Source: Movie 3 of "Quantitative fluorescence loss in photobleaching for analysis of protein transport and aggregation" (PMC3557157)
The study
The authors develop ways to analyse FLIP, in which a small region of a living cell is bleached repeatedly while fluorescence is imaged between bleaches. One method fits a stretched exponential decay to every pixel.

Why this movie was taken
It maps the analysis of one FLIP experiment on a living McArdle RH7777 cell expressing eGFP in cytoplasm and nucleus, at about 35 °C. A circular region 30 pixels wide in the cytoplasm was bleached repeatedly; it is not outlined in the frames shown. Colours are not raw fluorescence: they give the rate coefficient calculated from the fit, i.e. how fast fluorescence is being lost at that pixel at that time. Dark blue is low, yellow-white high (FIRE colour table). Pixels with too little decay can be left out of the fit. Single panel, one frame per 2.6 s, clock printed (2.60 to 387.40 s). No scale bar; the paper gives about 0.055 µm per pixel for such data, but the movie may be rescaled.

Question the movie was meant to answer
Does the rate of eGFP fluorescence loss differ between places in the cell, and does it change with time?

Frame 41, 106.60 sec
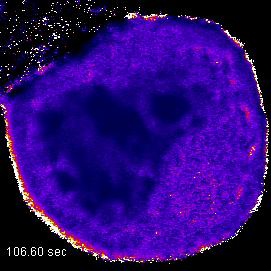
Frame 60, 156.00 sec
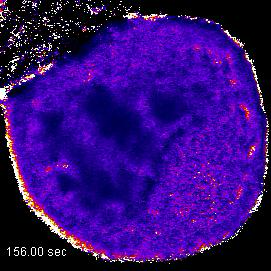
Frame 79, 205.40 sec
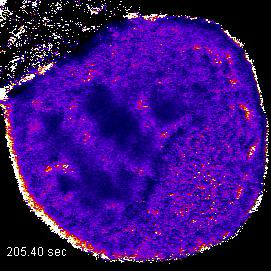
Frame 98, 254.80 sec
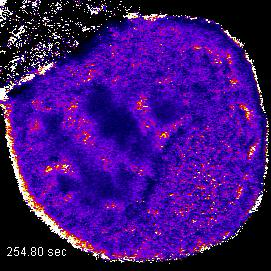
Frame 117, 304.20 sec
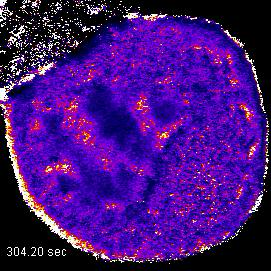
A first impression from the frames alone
One intranuclear domain stays slow while its flanks accelerate past the cytoplasm. Seen: from about 78 s a diagonal band pulls ahead. By 205 s the bands match the cytoplasm, while the elongated lobe keeps a low, smooth rate to the end and yields only at its margins. Established: free eGFP should mix across a nucleus within seconds, so pore leakage alone should empty all of it in proportion. The notes' raw-movie readings (lobes 20-27% left at about 205 s, bands 4-12%) say the lag is not only fitted. Inference: the lobe may be a domain that eGFP prefers or leaves slowly, or a poorly connected nuclear lobe. The late excess of the bands over the cytoplasm is insecure, because little signal remains there.

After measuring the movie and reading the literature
Bright parts of the nucleus fade more slowly
In one cell whose cytoplasm is bleached again and again, four protein-rich patches of the nucleus keep their fluorescence longer than the dim bands beside them, as the authors already report; but in the raw images most of the gap opens suddenly at about 105 s, so part of it may be a change in focus or nuclear shape.

The cause of this pattern cannot be tested here: there is one cytoplasm-bleached cell, one optical section and no DNA dye in that cell. What follows is about that cell.

eGFP leaves the nucleus late because it must pass the nuclear pores. The first reader saw that the nucleus does not empty evenly. In the rate map that is right: an elongated lobe stays at 0.0065-0.0124 /s from frame 30 to the end while four band regions climb to 0.043-0.092 /s and the cytoplasm stays near 0.025 /s. But every rate is computed from two fitted numbers, so I measured the raw movie of the same cell.

Seen there: four of four bright patches keep more of their fluorescence than four of four bands at frames 60, 79 and 98. So the lobe is not a special single domain; retention follows initial brightness (rho 0.76 at frames 77-81). One hidden black level cannot explain this: it would have to be 20-193 grey levels depending on region and time, whereas cytoplasmic decays suggest 2-4.

Also seen, and against a simple slow domain: the bands lead slightly at frame 27, hold more than the lobe at frame 41, then fall to 0.65-0.68 of their value by frames 46-49 while the lobe falls to 0.92. Around frames 78-83, a quarter of nuclear pixels brighten by more than 5%, which bleaching cannot do. At both moments the unbleached neighbour changes by 4-6%. Sideways movement is too small to produce the step; an axial focus or shape change could contribute, but this is untested.

The claim that bands overtake the cytoplasm is not supported. Raw loss over frames 53-78 is 0.018-0.025 /s in the bands and 0.024-0.025 /s in top cytoplasm and rim, and bands are below one grey level by frame 117. Leaving the step out of a refit brings the final band rates down to 0.029-0.036 /s, close to cytoplasm.

The finding is in the source paper: Fig. 5 plots this lobe and its flank, the text states that eGFP-rich nuclear regions lose fluorescence more slowly, and Fig. S9 repeats it in nucleus-bleached cells with DNA staining. The authors' own S8 simulation shows that brightness and time constant can correlate without a special domain. The group later modelled local hindrance; FCS in human cells found no link to chromatin density. What is left is a caution: the step visible in Fig. 4D box 1 inflates the late rates.

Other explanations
1. Axial focus or nuclear shape change as the main cause (~0.35). For: time-locked step in 4 of 4 bands; rising pixels at 78-83; the unbleached neighbour falls ~4% (106.5 to 102.1) over frames 42-46 and rises ~6% (97.6 to 103) over 79-83, coincident with both events, which my first report missed. Against: 4% is far less than the 32-35% band loss, and neighbour texture shows no jump. Not settled without a z-stack.
2. In-plane movement (~0.03 as the cause of the step). The nucleus shifts ~0.3 px and the lobe ~1.25 px; a 1.25 px shift lowers the bands at most to 0.97-0.98, and 2.5 px to 0.94-0.97, against 0.65-0.68 seen.
3. Hidden black level (~0.05 as the main cause). Equal fractions would need 36-193 grey levels at frame 60, 22-95 at 79 and 20-40 at 98, with no common value; cytoplasmic decays fitted as one exponential give 2.3-3.6 (which assumes that form). It does weaken late values: with 10 added, rho at frames 96-100 falls from 0.82 to 0.54.
4. Curve fit creating the late band excess over cytoplasm (~0.85 for that excess only). k(t) is a power law of tau and h. Dropping the step halves or nearly halves it in most bands. It does not create the raw gap.
5. Thin nucleus overlapped by cytoplasm as the main cause (~0.1). A fixed mixture predicts an early band deficit; a small one is seen at frame 27 but is reversed by 41. Not excluded together with rival 1.
6. Poorly connected lobe: untested.

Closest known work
Nearest: PMC3557157 (source, opened): same cell, regions and claim. Left as new: only the time-locked step and its effect on the late fitted rates, a caution about this fit.
PMC5780497 (opened, passages): same group, eGFP FLIP in McArdle cells; models spatially varying hindrance with k+ high where initial intensity is high; names partitioning, crowding, DNA barriers. Same phenomenon; no such step in the passages read.
PMC9269098 (opened, passages): mode decomposition of eGFP FLIP in McA cells; nuclear delay and small lateral displacements, not the bright/dim contrast.
PMC2660426 (opened, passages): FCS in human cell lines; eGFP mobility and concentration do not correlate with chromatin density. This counts against a general chromatin explanation.
PMC6053083, PMC6428914: search hits, not opened.

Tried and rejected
A first colour table gave kinked decays and was replaced; the replacement recovers simulated values within ~1.3 levels, assuming 4:2:0 colour compression. In-plane movement: rejected for the step. One hidden offset: rejected as main cause. Grey-level-locked display artefact: rejected. My earlier statement that the neighbour cell shows no jump is withdrawn: its mean changes 4-6% at both events. My earlier statement of no early band lead is narrowed: a small lead exists at frame 27 and is gone by 41. The rising-pixel count was rechecked with matched windows; 75-80 and 81-86, which overlap the event, are also raised at 10.6% and 7.1%. Saturation: 0.4% of pixels >250 in frame 1 by the first colour table, overlays included.

